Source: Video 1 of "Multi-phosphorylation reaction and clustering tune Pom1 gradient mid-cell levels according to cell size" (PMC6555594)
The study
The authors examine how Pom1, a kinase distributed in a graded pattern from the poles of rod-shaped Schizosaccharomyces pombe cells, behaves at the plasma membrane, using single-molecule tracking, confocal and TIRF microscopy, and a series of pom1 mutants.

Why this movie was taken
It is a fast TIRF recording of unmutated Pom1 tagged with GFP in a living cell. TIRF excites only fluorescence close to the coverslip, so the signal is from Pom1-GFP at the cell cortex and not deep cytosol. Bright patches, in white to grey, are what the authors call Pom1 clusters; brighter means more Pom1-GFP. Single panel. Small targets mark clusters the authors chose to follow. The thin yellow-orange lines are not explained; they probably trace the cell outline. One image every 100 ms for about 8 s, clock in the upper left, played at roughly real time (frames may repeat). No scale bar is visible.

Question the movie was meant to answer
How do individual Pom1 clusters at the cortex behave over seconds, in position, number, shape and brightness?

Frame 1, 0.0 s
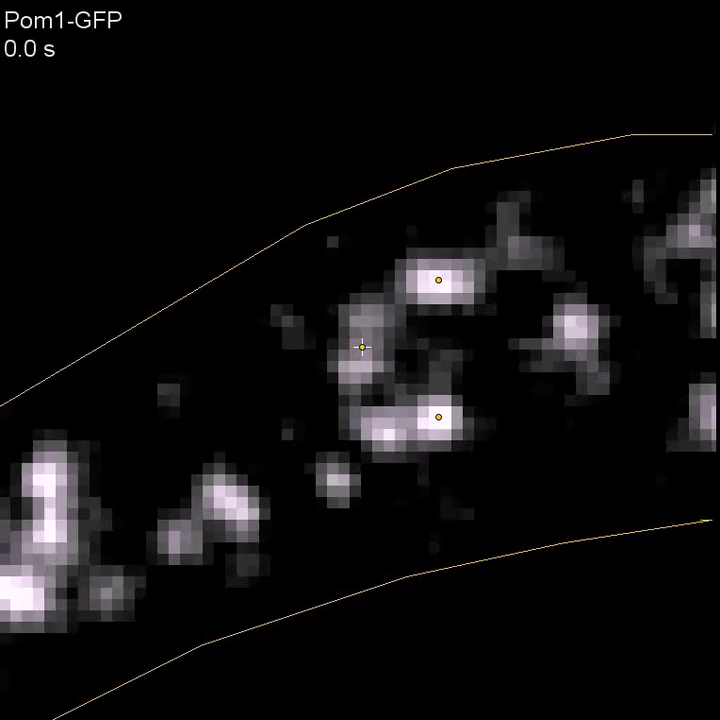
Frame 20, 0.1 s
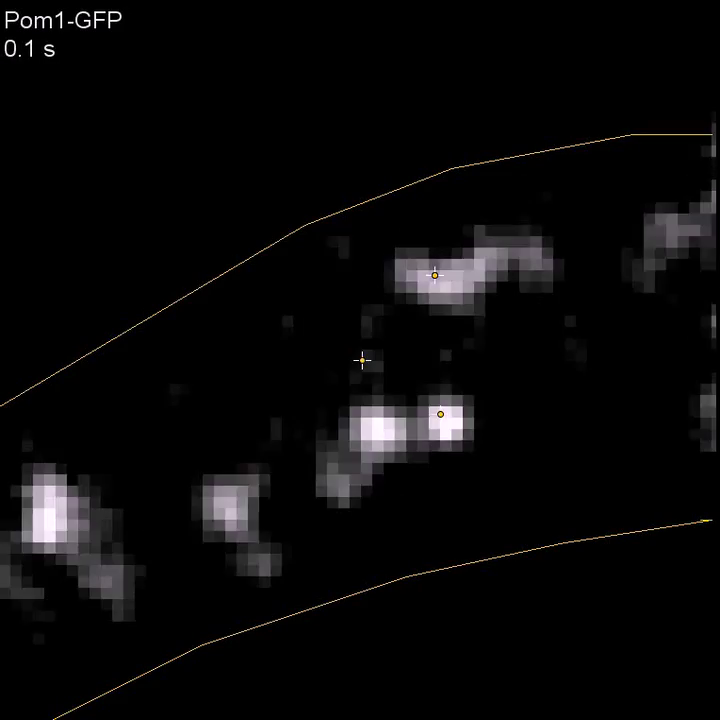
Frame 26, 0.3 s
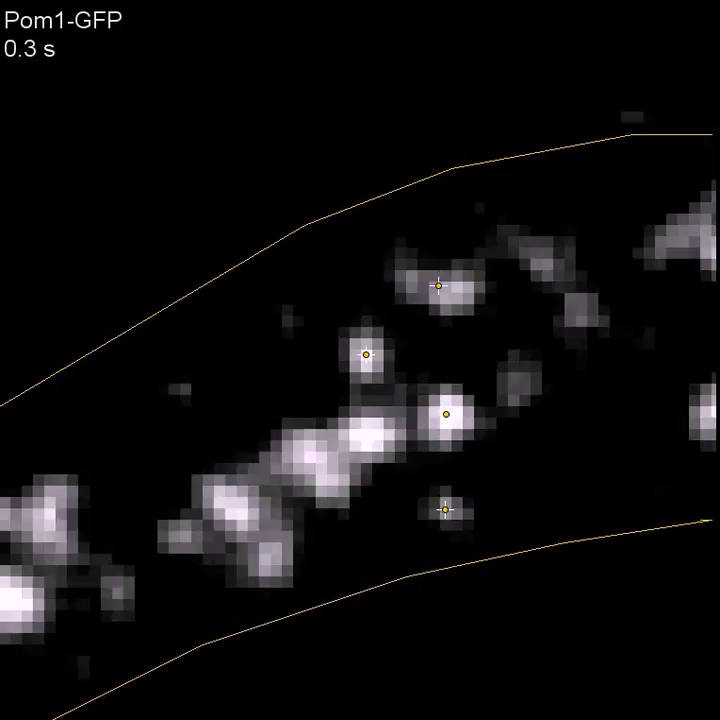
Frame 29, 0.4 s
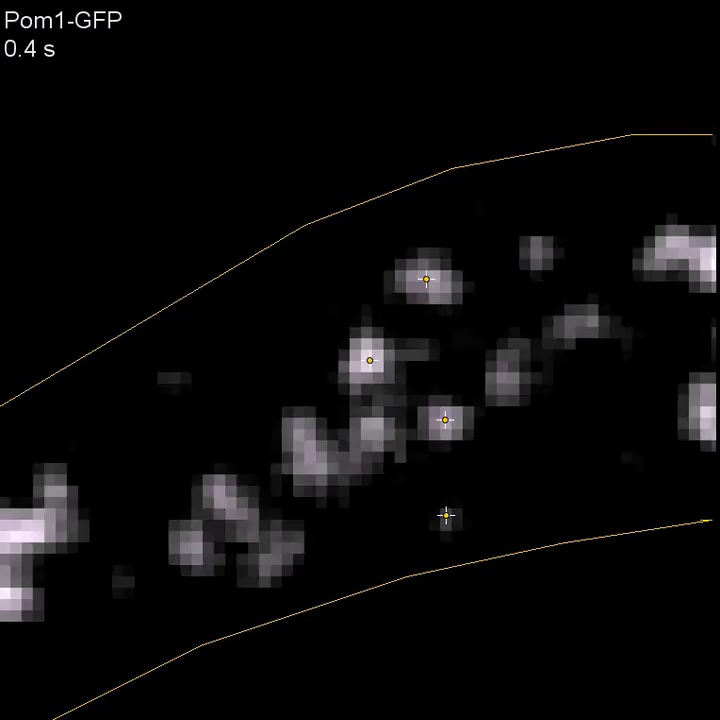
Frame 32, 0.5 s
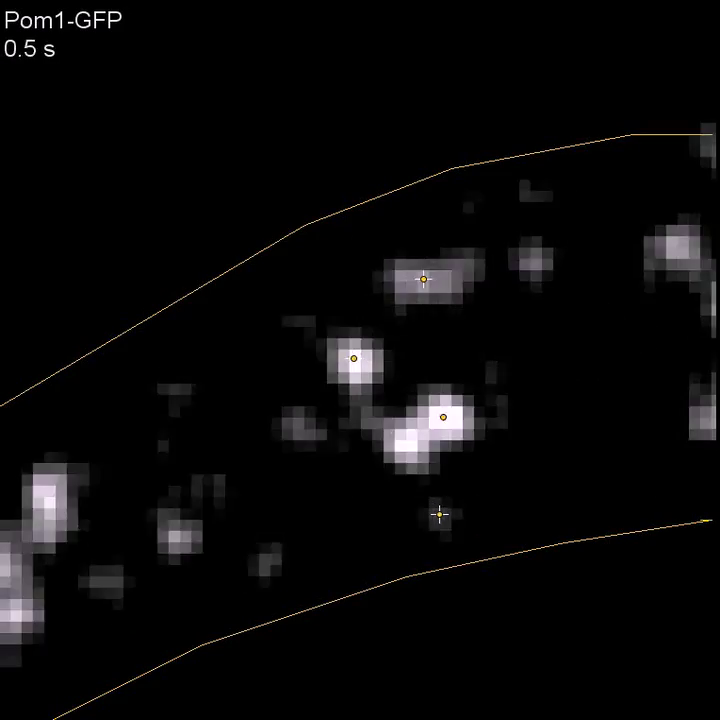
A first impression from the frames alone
An untracked weak Pom1 site stays in place for the whole movie in bare cortex. Seen: a small Pom1-GFP spot appears at almost the same place in most sampled images from 0.0 to 7.9 s (for example 0.0, 0.3, 0.4, 1.7, 2.4-3.0, 4.1-4.8, 5.7, 6.0, 6.4-7.1 and 7.9 s). It is usually barely above the display floor, is undetected in several images, and is clearly richer at 5.1 and 6.0 s. Neither the authors' targets nor the notes followed it. Because it has no rich neighbour to blur with, it shows site recurrence more cleanly than the marked clusters. Inference: a fixed cortical feature may hold or repeatedly recruit a little Pom1 where the rest of the cortex recruits none. The rises in content and small shape changes argue against a simple hot camera pixel but do not exclude a fixed background spot with Pom1 passing over it.

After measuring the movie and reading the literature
Faint Pom1 spot flickers but barely moves
In one yeast cell, a faint, mostly isolated spot of the protein Pom1 near the cell edge flickers in and out at almost the same place for an eight-second movie, most simply as a small, confined version of the flickering clusters the authors already describe.

The decisive tests could not be run: no raw data, GFP-free cell, moved cell or second marker is available. What follows concerns one site in one cell, picked after looking.

Pom1 is a kinase that gathers in small clusters on the inner face of the fission yeast membrane. The first reader noticed a faint, untracked spot near the upper edge of the cell that seemed to stay in place. It is there. In 79 distinct images a spot lies within 1.5 native pixels of one point in 61%, evenly across the movie, while the ring around it is almost dark (0.7 against 42 grey levels). Local scattering of the detections never exceeds 28%, and only 12 of 2105 in-cell pixels reach the site's value.

The spot is also still. For the first two thirds its position varies by 0.14-0.40 pixel, roughly 10-30 nm by my scale estimate. At a lag of 20 images its displacement is the smallest of 17 sites measured in four movies, though not at shorter lags. After 5 of 5 gaps of 2-6 images it returns within 1.41 pixels, and its dark images are grouped more than chance (P 0.007). In the last third it brightens, stretches and shifts, and twice links with signal to its lower left. It gains content while the field loses about half its brightness, without following the rest of the field.

The recurrence is not special: the site ranks fourth of 11 in its movie, just behind the authors' small bottom target. Comparable isolated edge sites appear in 2 of 3 other movies, both mutants; the second wild-type movie has only a weak one.

What holds it there is untested. The simplest account, about 65%, is one small confined cluster hovering around the display floor. The paper describes its marked clusters dimming, vanishing briefly and in one case reappearing at the same location, and many last at least 8 s. A companion paper finds Pom1 clusters confined to submicron corrals. An anchor that recruits Pom1 repeatedly is possible (about 15%), but rebinding cannot be told from dimming when everything below the floor is zero. A fixed camera or background spot is as likely (about 15%): 26 of 36 early peaks fall on one pixel. The spot-like profile, 2x2 cores, rising content and late shift argue against that as the whole story.

The site appears as an unlabelled dot in Fig 5F. Fig 6 shows Pom1 fluctuating similarly on and beside Cdr2 nodes, read as random collisions. I score this as a further case of known cluster flicker.

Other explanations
1) A fixed cortical anchor that repeatedly recruits Pom1 (about 15%). For: stillness through gaps, nearly empty surroundings, rising content. Against or missing: no marker for Tea4, Cdr2 nodes, ER or eisosomes; a clipped movie cannot separate rebinding from dimming; the spot shifts and stretches in the last third.
2) A fixed camera or background spot, with Pom1 sometimes passing over it (about 15%). For: 26 of 36 early peaks on one pixel; lag-independent position; at peak 25-60 slightly more compact than other main-movie spots (total/peak 3.01 against 3.62; Video 2 spots are 3.16). Grouped dark images do not exclude a camera pixel that switches. Against: 2x2 bright cores in some frames, a profile unlike a flat 3x3-smoothed hot pixel, brightness rising while the field dims, a late shift of 1-3 px, and no visible spots in the paper's cytosolic-GFP cells by TIRF (still image). It could still explain the faint early part.
3) Chance passage of unrelated Pom1 clusters (under 3%). Against: null maximum 0.28 against 0.61, and empty surroundings.
4) Focus, bleaching or display artefact (about 2%). Against: no detrended correlation with the rest of the field.

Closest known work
PMC6555594 (source, opened): same dimming and re-brightening, temporary disappearance and reappearance in place; differs in that no unmarked isolated site was followed and positional recurrence was not measured. PMC6524964 (companion Pom1 paper, nearest outside paper, passages opened): TIRF of Pom1-mNG clusters with minimal diffusion in submicron corrals, D 0.134 um2/s, bound under 2 s on average; same confinement, but in the passages read it does not report one site reoccupied for 8 s. PMC3322162 (budding yeast cortical ER and fixed membrane domains, abstract only): no link to Pom1. Left as new: only the measured positional recurrence of one weak site in one cell.

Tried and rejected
Repeated frames were collapsed; the first trace sampled seven images twice, corrected in checks. Occupancy lists for Videos 3 and 4 in a check were contaminated by the drawn outline and redone with a mask. Whole-field brightness as a focus test: no link. Independent on/off noise alone: not favoured. Single smoothed hot pixel as the whole explanation: not favoured. Same-camera-pixel, GFP-free and raw-intensity tests: impossible with the files. Five literature searches gave no direct report of fixed cortical Pom1 sites.

